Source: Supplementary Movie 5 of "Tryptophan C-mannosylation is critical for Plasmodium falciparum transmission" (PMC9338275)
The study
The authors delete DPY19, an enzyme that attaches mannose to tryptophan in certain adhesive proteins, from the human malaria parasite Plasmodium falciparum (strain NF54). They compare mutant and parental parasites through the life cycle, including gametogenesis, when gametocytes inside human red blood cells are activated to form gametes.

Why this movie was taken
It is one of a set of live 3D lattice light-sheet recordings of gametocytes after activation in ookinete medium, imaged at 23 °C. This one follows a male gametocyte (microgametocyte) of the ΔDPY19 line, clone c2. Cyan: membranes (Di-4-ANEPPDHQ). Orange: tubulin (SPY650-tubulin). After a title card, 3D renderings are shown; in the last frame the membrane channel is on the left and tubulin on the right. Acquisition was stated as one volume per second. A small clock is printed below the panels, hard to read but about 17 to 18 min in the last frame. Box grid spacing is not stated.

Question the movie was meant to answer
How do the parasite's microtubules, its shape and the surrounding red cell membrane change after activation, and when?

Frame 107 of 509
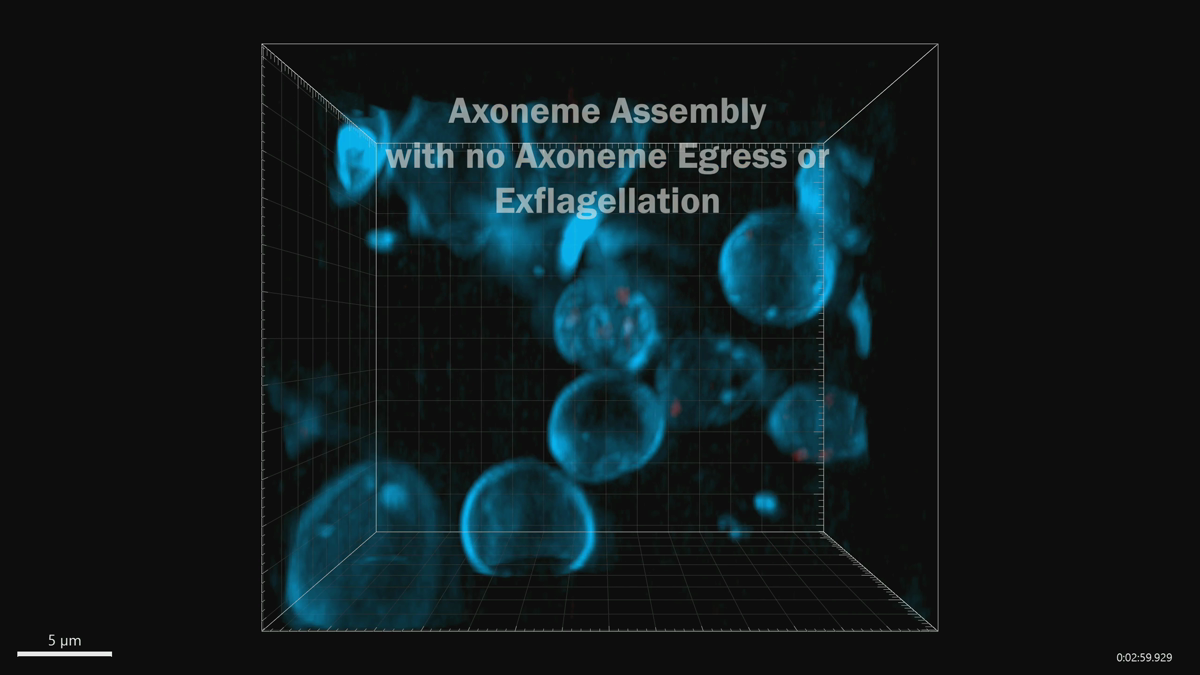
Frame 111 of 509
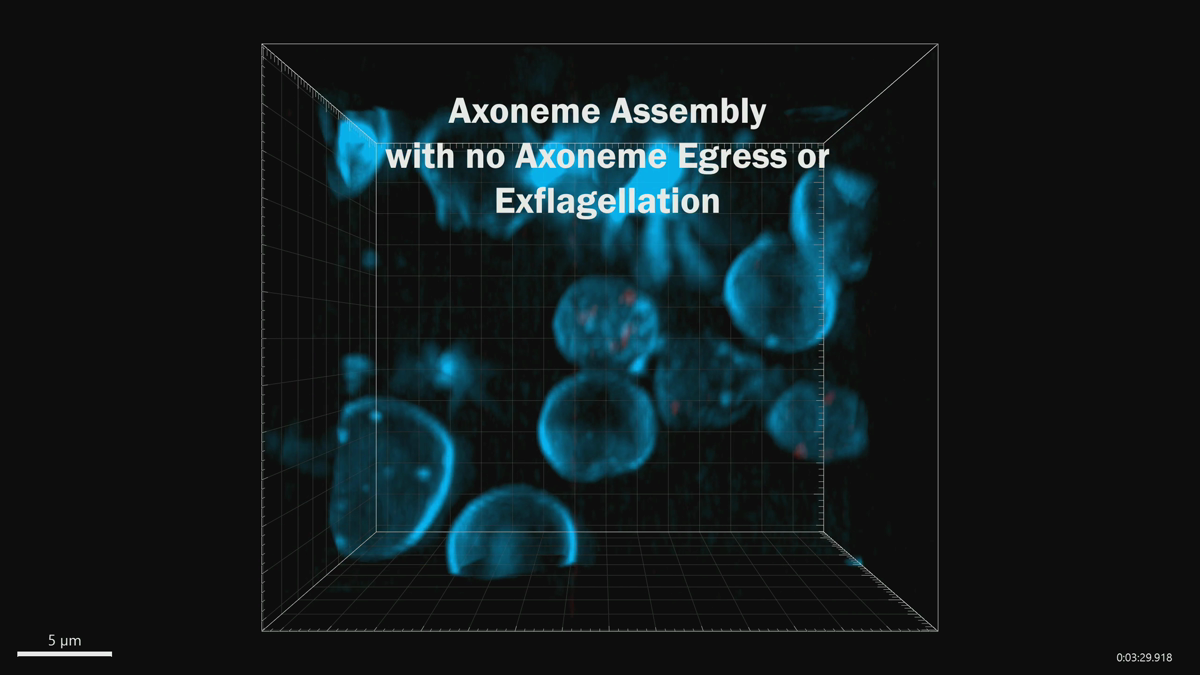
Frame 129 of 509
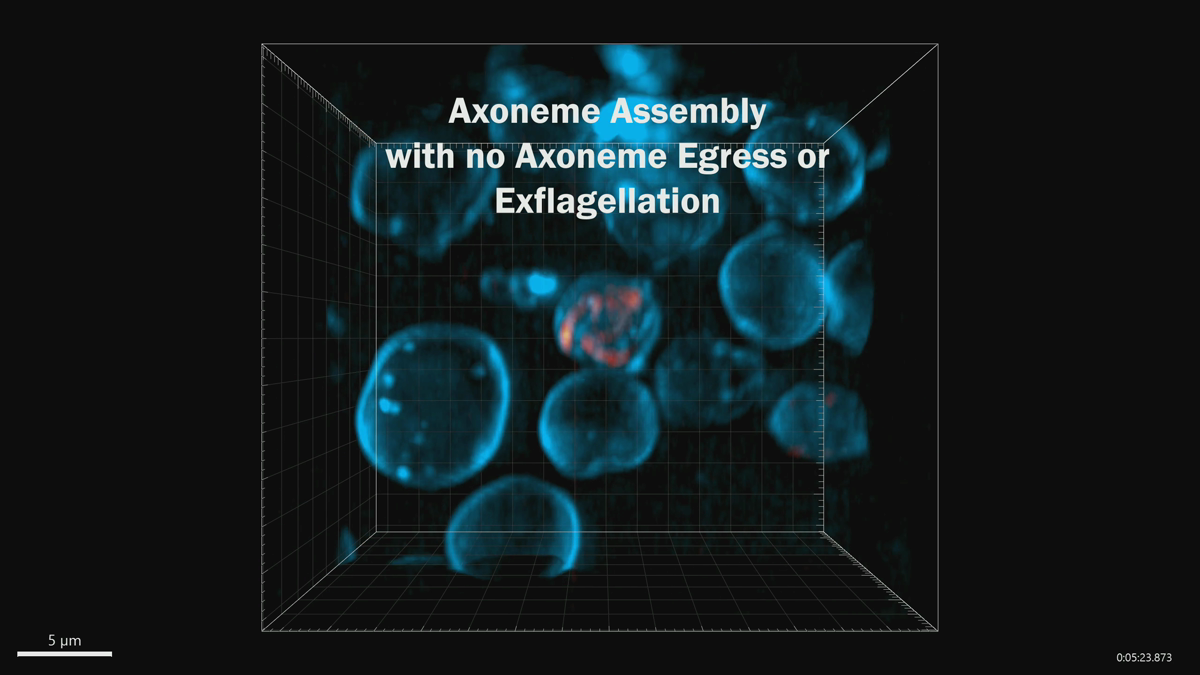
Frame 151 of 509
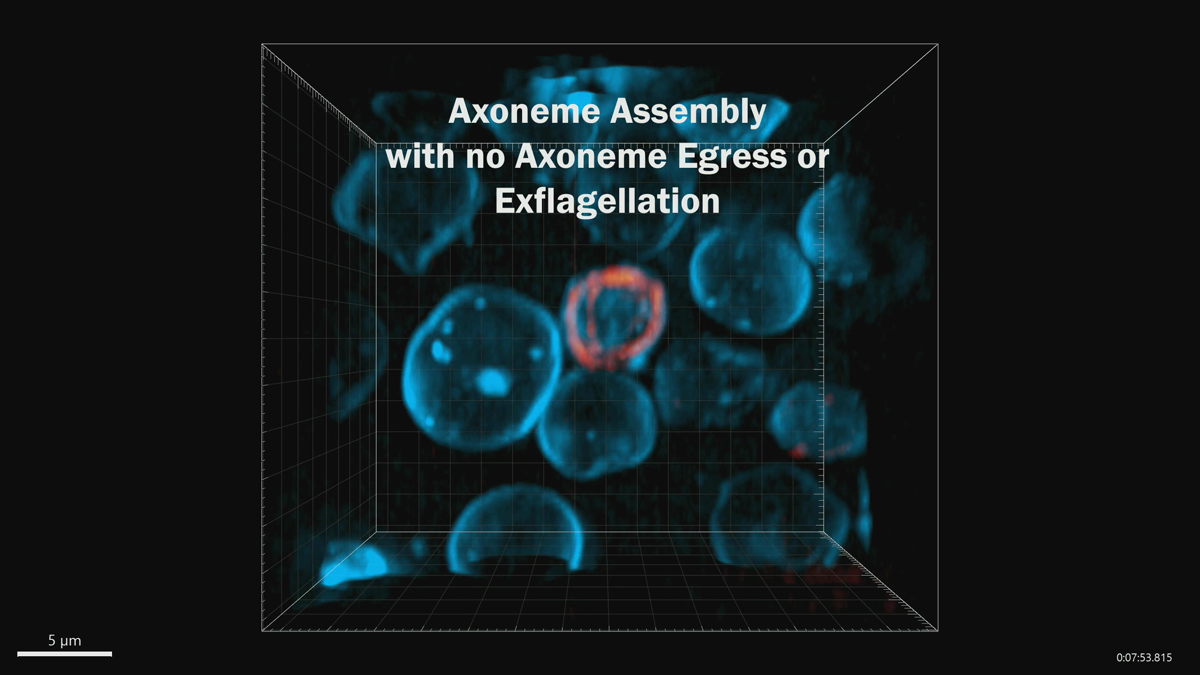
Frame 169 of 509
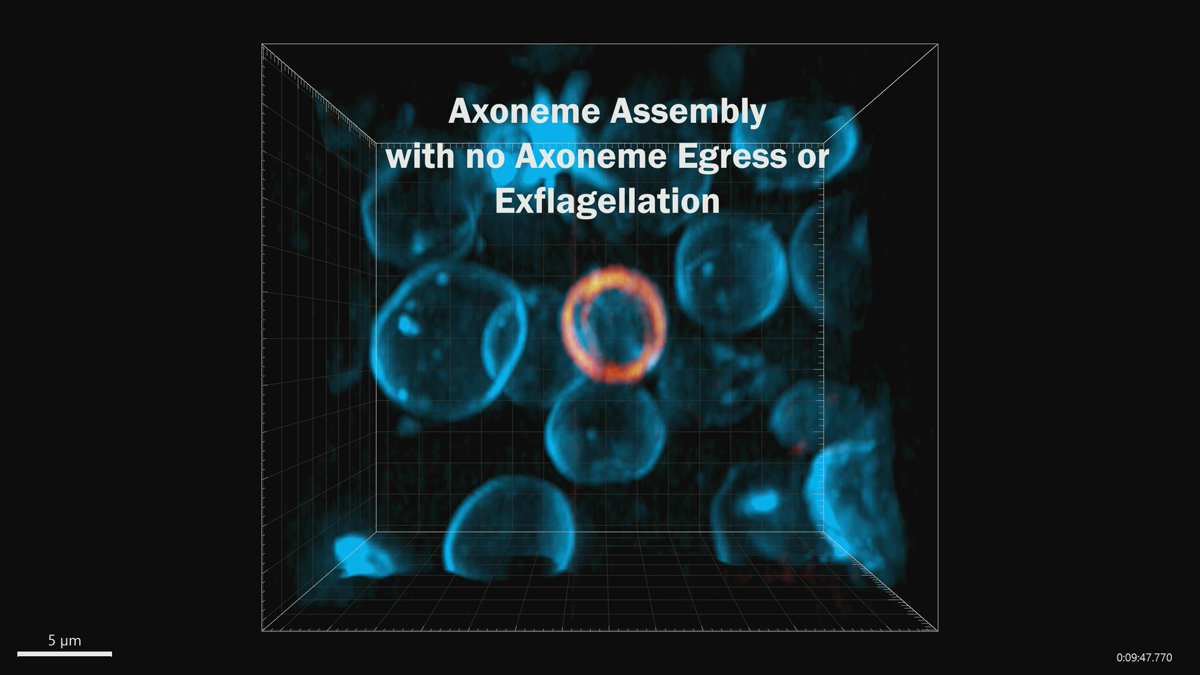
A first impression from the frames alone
No red cell envelope is ever resolved around the male, so the block could lie after host membrane loss. Seen: from its first clear view the male is about 5 µm across, patchy inside and lacks a rim as strong as the uninfected cells have. Its membrane outline is about as wide as the tubulin ring, with no shed membrane beside it. Inference: either host and vacuole membranes lie tightly against the parasite, or the host membrane was already lost or altered before the male entered view. In the second case the failure is in releasing flagella, not in leaving the red cell, and 'failed egress' would cover a different step. The dye does not separate close membranes.

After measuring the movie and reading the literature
Host membrane around arrested male parasite stays unresolved
In one recording, a mutant male malaria parasite that built its flagella but never released them shows no visibly separate red cell wall, yet a small membrane tag clings to its side throughout, so the movie cannot tell whether it was still inside the red cell or already out.

To become gametes, a male malaria parasite must leave its red cell and free its flagella. Here one DPY19-deletion male assembles a coil of axonemes and stops. The first reader saw no red cell envelope and suggested that the block could lie after host membrane loss. The deciding test, a host-specific marker or electron microscopy of this cell, cannot be run on the movie, so the question stays open.

The core observation holds for this 1 male. Its rim is scarcely brighter than its interior (ratio 1.08-1.17), while one touching red cell gives 3.05-3.47. No second outline is visible at any stage, and the finished coil reaches the membrane edge.

Two supporting statements fail. The rim is about 85% as bright as the neighbour's, with overlapping quartiles; a bright interior masks it. And membrane is present beside the male: a bright tag at the lower right in 16 of 16 sampled split frames, changing from two knobs to a flap to an arc. It may be a collapsed part of the host cell, a remnant of an opened one, or parasite; one general dye cannot say.

I tried two indirect tests, and neither discriminates. The space between coil and outline depends on stage: this male has 1.1 um early and about 0.2 um later, and the fully egressed male of Movie 1 still shows 0.54 um. At matched coil size the gap here (0.66 um) is somewhat below Movie 2 (0.86-1.07 um) and Movie 4 (0.78 um), which weakly favours a tighter or absent envelope. Size overlaps too: Movie 4's enclosed male has a smaller outline than this one.

Among the other males, 0 of 4 match. Movie 1 shows genuine egress beside a round ghost; Movies 2-4 show an outline or compartment beyond the coil. The present male has neither a ghost nor a visible compartment, and was not followed before it fell in.

The paper calls this cell intracellular (Fig. 4e) and counts its class (7 of 14) as not egressed. Scoring was manual, and I found no membrane criterion. Supplementary Fig. 7 has no host marker. MTRAP-null males trapped inside both host membranes make enclosure plausible; drug-blocked males that egress show that the steps can separate.

My estimate is inference: tight envelope 50%, earlier loss 30%, stalled opening 20%. Seen: unresolved membranes and a lasting tag in one cell. Untested: which membranes they are, why release fails, and the other six arrested males.

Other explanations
1. Host membrane shed or opened before the male entered the box; tag is a remnant; block in flagellar release (about 30%). Seen for: no second outline; tag; cell not followed before frames 64-65. Against: rim not weak; no red-cell-sized ghost attached, while Movie 1's egressed male has one (1 of 1), though a ghost could have been lost earlier.
2. Partial opening that stalled during the movie (about 20%). For: tag changes from knobs to flap to arc. Against: it does not visibly roll back, and cell rotation gives similar shapes.
3. Display artefact: projection, saturation and a bright interior hide a normal rim. It largely explains the 'weak rim' statement and is compatible with the best explanation and rivals 1-2.

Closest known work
PMC5104695 (passages opened), nearest: MTRAP-null males assemble motile axonemes and remain inside intact vacuole and erythrocyte membranes by EM. Same: axonemes, no release, related pathway. Differs: membranes resolved there; a beating bundle rather than a peripheral ring.
PMC8853644 (passages opened): live P. falciparum males with WGA on the host membrane; 50% of males treated with 1294 and 50% with ML10 fully egress although gamete formation is blocked. Same: egress uncoupled from gamete formation. Differs: blocked before normal axonemes.
PMC4194377 (passages opened): WGA prelabelling; 5 of 30 males kept a ghost nearby. Differs: exflagellating males.
PMC5824807, PMC6766862, PMC5646254: abstract openings only.
Left as new: only that this one published cell does not itself show the host membrane on which its label depends.

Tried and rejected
Gap between coil and outline as a test of enclosure: rejected, since it falls with coil stage in this male and Movie 1's bare male also shows 0.54 um. Body size: rejected, since Movie 4's enclosed male has a smaller edge radius (2.70-2.74 um) than this one. Rim brightness as proof of host loss: rejected (about 85%, overlapping quartiles, one red cell). Outline growth over time: too noisy near touching cells. Movie 1 and Movie 4 circle fits include neighbouring structures. Cross-movie absolute intensity not used as evidence of dye amount, because display scaling may differ. Centres in other movies were set by eye.

